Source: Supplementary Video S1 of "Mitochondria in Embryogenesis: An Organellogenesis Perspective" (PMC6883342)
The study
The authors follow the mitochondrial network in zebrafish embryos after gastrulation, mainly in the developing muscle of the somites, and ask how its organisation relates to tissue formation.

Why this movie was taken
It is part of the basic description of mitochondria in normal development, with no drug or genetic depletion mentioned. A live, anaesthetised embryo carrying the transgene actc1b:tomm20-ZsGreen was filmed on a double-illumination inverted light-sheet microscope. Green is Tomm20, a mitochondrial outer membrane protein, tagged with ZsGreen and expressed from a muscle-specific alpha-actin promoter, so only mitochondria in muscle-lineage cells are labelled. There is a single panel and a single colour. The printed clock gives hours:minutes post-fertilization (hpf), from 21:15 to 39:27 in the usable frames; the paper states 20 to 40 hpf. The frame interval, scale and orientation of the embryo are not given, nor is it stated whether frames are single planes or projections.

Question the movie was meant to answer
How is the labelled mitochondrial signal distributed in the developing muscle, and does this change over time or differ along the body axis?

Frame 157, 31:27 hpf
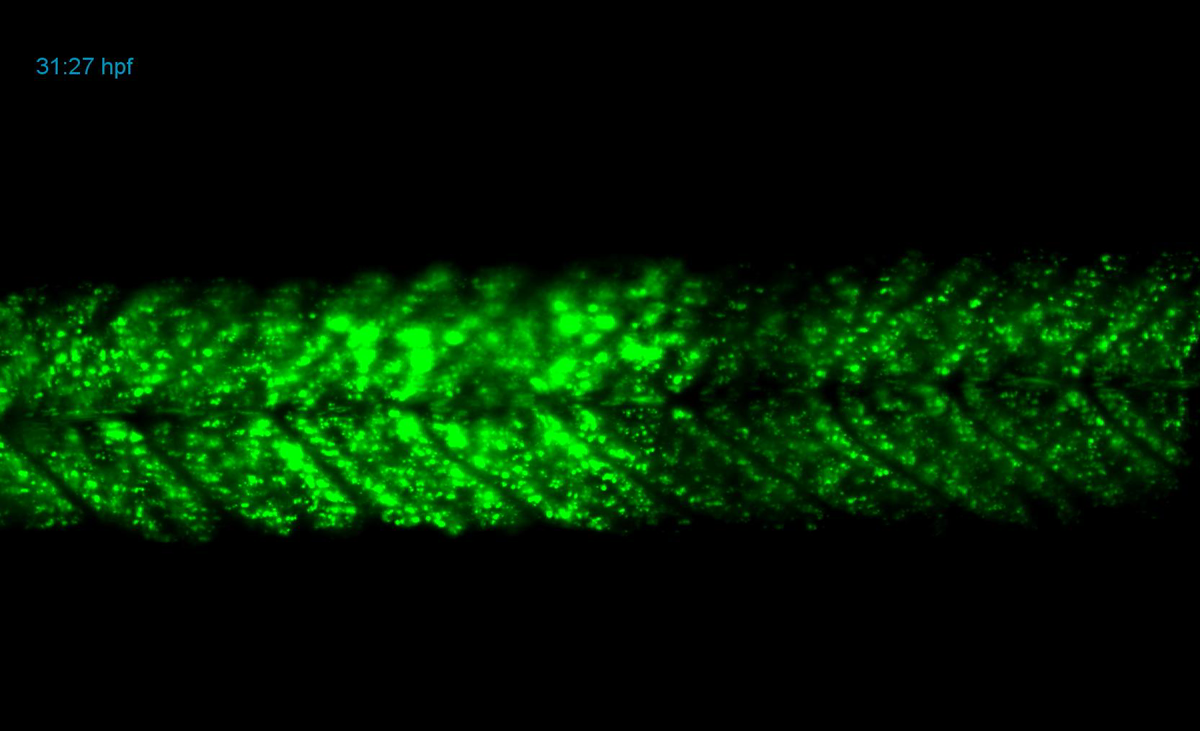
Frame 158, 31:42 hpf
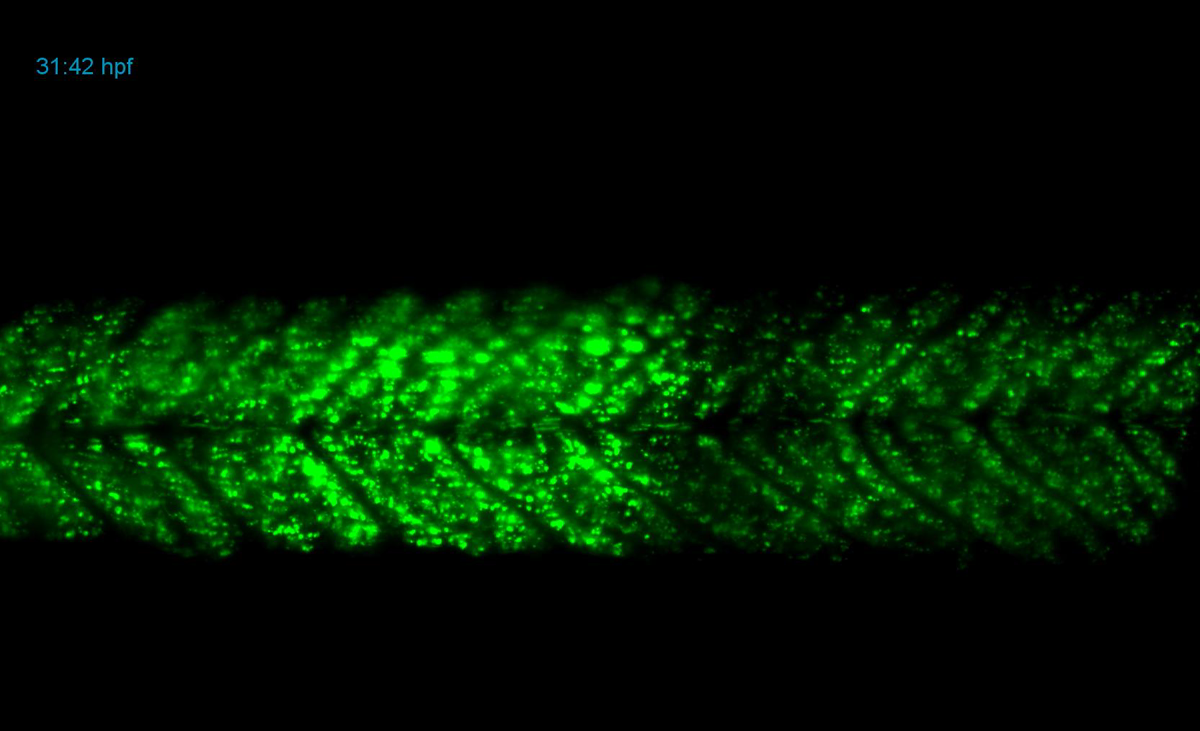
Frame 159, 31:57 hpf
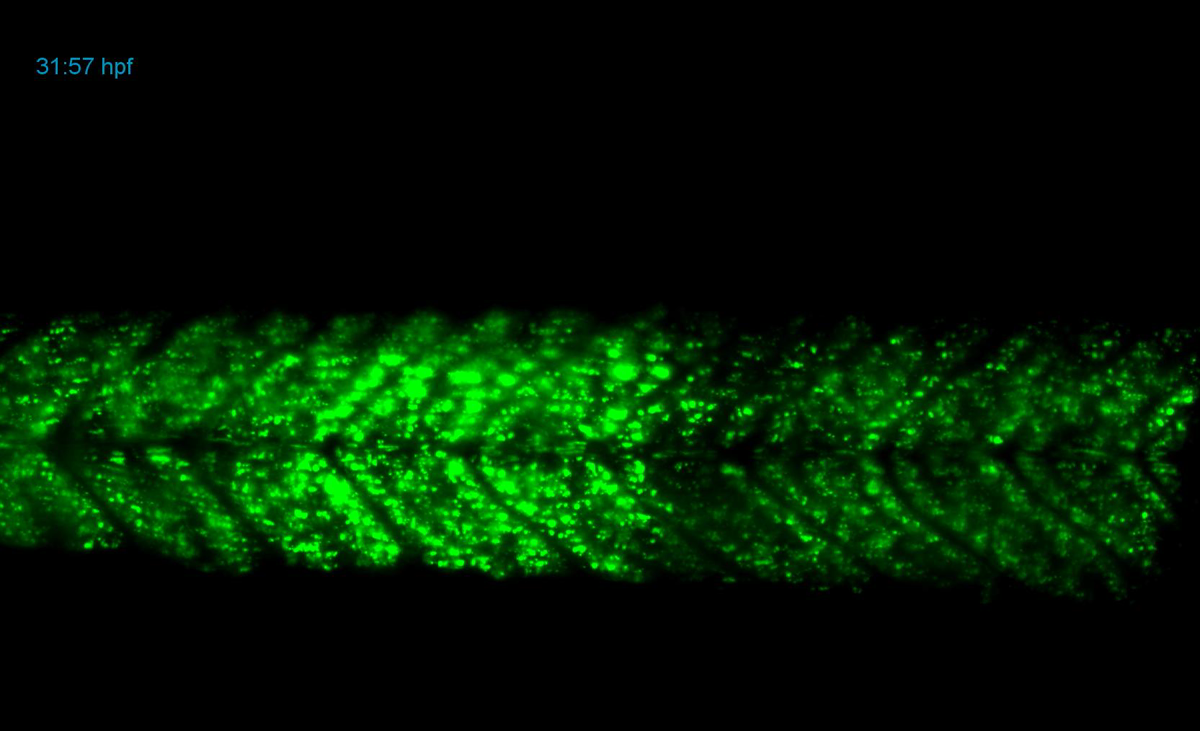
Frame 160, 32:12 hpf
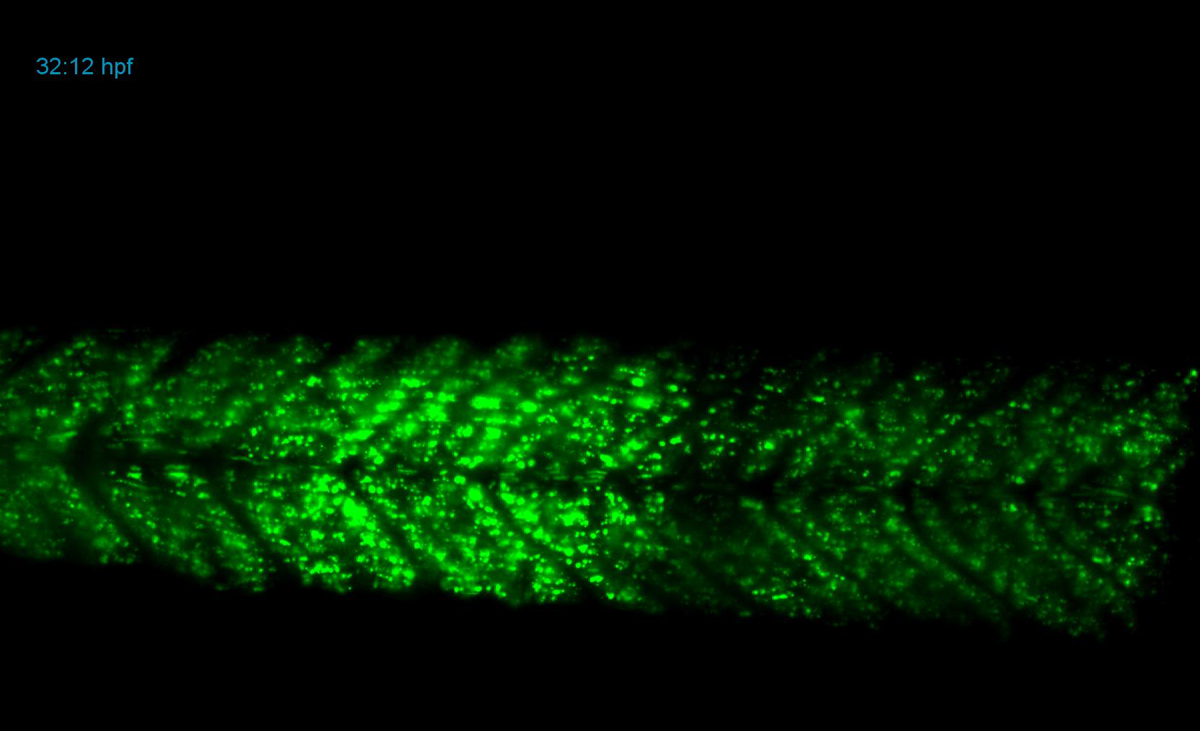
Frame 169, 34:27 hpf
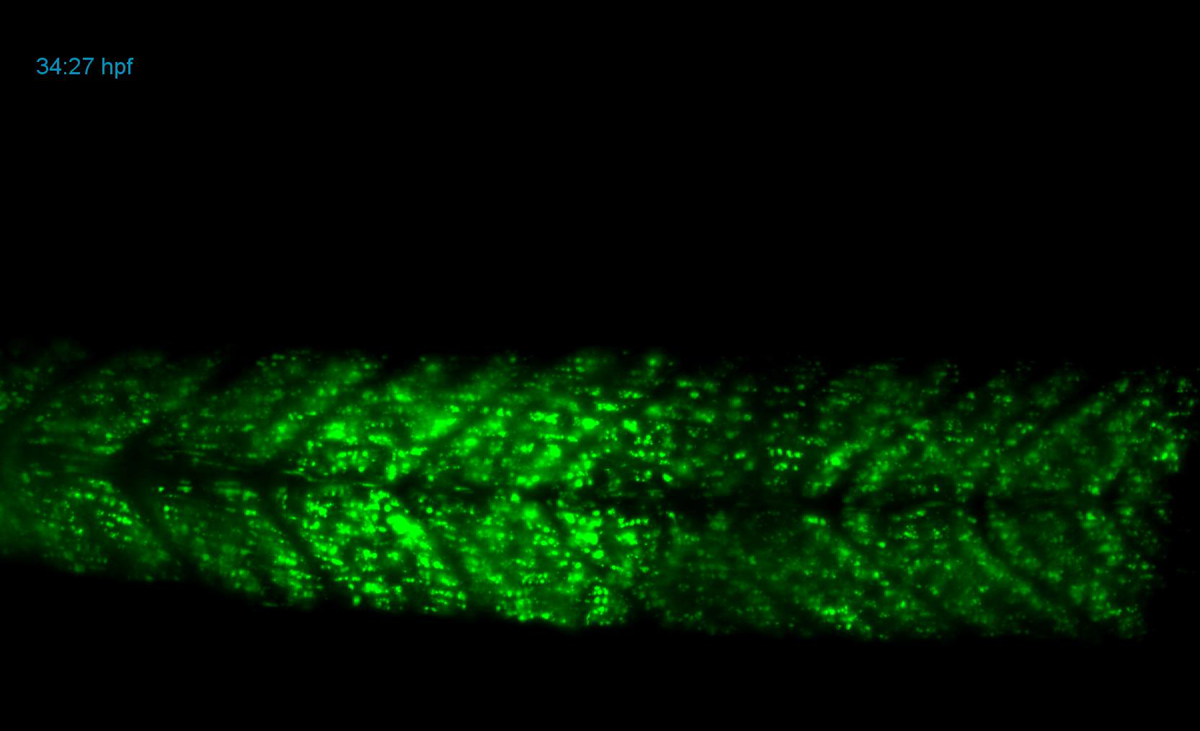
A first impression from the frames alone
Mitochondria at the seam look like thin continuous streaks while those in neighbouring muscle look beaded. From 31:27 to 34:42 fine, parallel axial streaks lie within the seam, travel with their segments and repeat in neighbouring segments. A particularly long, thin streak is visible at 34:27–34:42. Muscle only slightly away from the seam, in the same field and equally sharp, is dominated by round puncta and blocks. That local contrast could mean a more tubular mitochondrial form in seam fibres, and it argues against blur as the only reason for beading. Lower reporter levels there could also reduce ZsGreen clustering, or dim out-of-plane fibres could be seen edge-on.

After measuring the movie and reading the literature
Streak-like mitochondria along the midline muscle seam
In one living zebrafish embryo, about one in six labelled mitochondrial spots at the seam between upper and lower trunk muscle was drawn out lengthwise, against about one in 23 nearby; which cells these belong to, and whether each streak is one mitochondrion, was not tested.

Not tested, and not testable in this movie: which cells the streaks belong to, and whether a streak is one mitochondrion. There is no cell-type label, no monomeric or matrix reporter, and streaks are only about three pixels wide.

What is seen is a difference in spot shape. The horizontal myoseptum is the seam between upper and lower trunk muscle. In nine frames of one embryo, about 54 of 346 bright spots within 12 px of it were more than three times as long as wide, against about 94 of 2,177 farther away. The fraction was higher at the seam in eight of nine frames, but the distribution differed at p<0.05 in only five. It was reversed at 31:42 and not significant at 34:27, a time the first reader singled out. Frames show the same structures repeatedly, so they are not independent. Most seam spots are not streaks, spots 18 px away are also somewhat elongated, and 28 long objects lie off the seam. The difference survives contrast matching, though dim seam spots are few. The long streak at 34:27-34:42 looks segmented, not continuous.

Imaging stripes are unlikely but not excluded: streaks in the same frame tilt differently, yet some lie near image-horizontal, and the illumination direction is unknown. The movie is a single plane, which weakens projection but not a depth effect in a drifting embryo.

The paper's stills show something similar without comment. In one 28 hpf image, stretched clusters lie in the seam between two bright, striated actin bands. At 24 hpf a row overlaps bright actin in the control and is not clear with cyclopamine, a Hedgehog blocker. That suits slow-lineage fibres such as muscle pioneers, which need strong Hedgehog. But the row is also weak or absent with the BMP blocker DMH1, where pioneers should not be lost. I hold the slow-lineage explanation at about 0.55.

Truly tubular mitochondria are less likely (about 0.25). A file of small mitochondria in a thin fibre would look the same. Beading in ordinary muscle may be partly the reporter: the endogenous marker looks finer, and a matrix reporter showed long-tubular mitochondria in white fibres at 1-2 dpf, red fibres being similar (PMC4506073).

The finding does not clearly repeat: FCCP-treated Video 2 shows rows by eye but little excess in counts, and control Video 3 could not be judged. What remains new is a modest, unremarked local shape difference in one embryo.

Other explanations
1) Rows of unresolved small mitochondria in thin fibres (about 0.5; overlaps with the best explanation). For: knots and gaps, segmented clusters (Fig 1B), chains of puncta in slow fibres (Fig S3). Against: some streaks look smooth at about 3 px width. Not resolvable here.
2) Depth: superficial slow fibres crossed by a drifting plane near the seam groove (about 0.25). For: one fixed plane, drifting embryo, frame-to-frame variation. Against: elongated clusters in the seam of a single confocal plane. Not tested.
3) Less ZsGreen clustering where expression is low, or reporter-made beading in ordinary muscle (about 0.25). For: endogenous MTCO1 looks finer (Fig S4); a matrix reporter shows tubular mitochondria in ordinary fibres. Against: contrast matching, a poor proxy for expression.
4) Light-sheet stripes or blur (about 0.05). For: some streaks lie within 1-2 deg of image-horizontal, and median seam-streak angles in frames 160 and 166 are near 0 while the seam tilts 2.5-3.2 deg; the illumination direction is unknown. Against: other streaks in the same frame tilt up to 12-13 deg, neighbours stay round, and confocal shows similar clusters.
5) Out-of-plane projection: weakened by the single-plane legend.

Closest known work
Nearest: PMC6883342 (source, opened): seam rows visible in Figs 1B and 7B, slow/fast difference stated, seam neither named nor measured. PMC4506073 (opened in passages): live matrix reporter in zebrafish muscle; white fibres reticulate and long-tubular at 1-2 dpf, red fibres similar from 1 to 5 dpf. Same: live mitochondrial shape by fibre type; differs: no seam cells, and it argues against a fibre-type shape difference at this age. PMC3486873 (opened in passages): origin of muscle pioneers and slow fibres and their Hedgehog/BMP control; no passage matched 'mitochondri'. PMC10855733 (search abstract only): slow and fast muscle mitochondria differ in number and shape in pufferfish. What is left as new: only a count of elongated spots at the seam in one embryo.

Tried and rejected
Dimness: contrast matching did not remove the difference, with few seam spots in dim bins. Position: overlapping parallel strips from -66 to +66 px show a graded peak at the seam. Stripes: angles vary within a frame, some near horizontal. Repeat in Video_2: axial streak share at y 350-380 was 7.8, 6.2 and 8.8% in three renders; in most other rows 0-8%, so essentially no clear excess; a row by image height is a crude seam mask in a rotating, zooming render. Searches found no paper on seam-fibre mitochondria; absence is weak evidence.

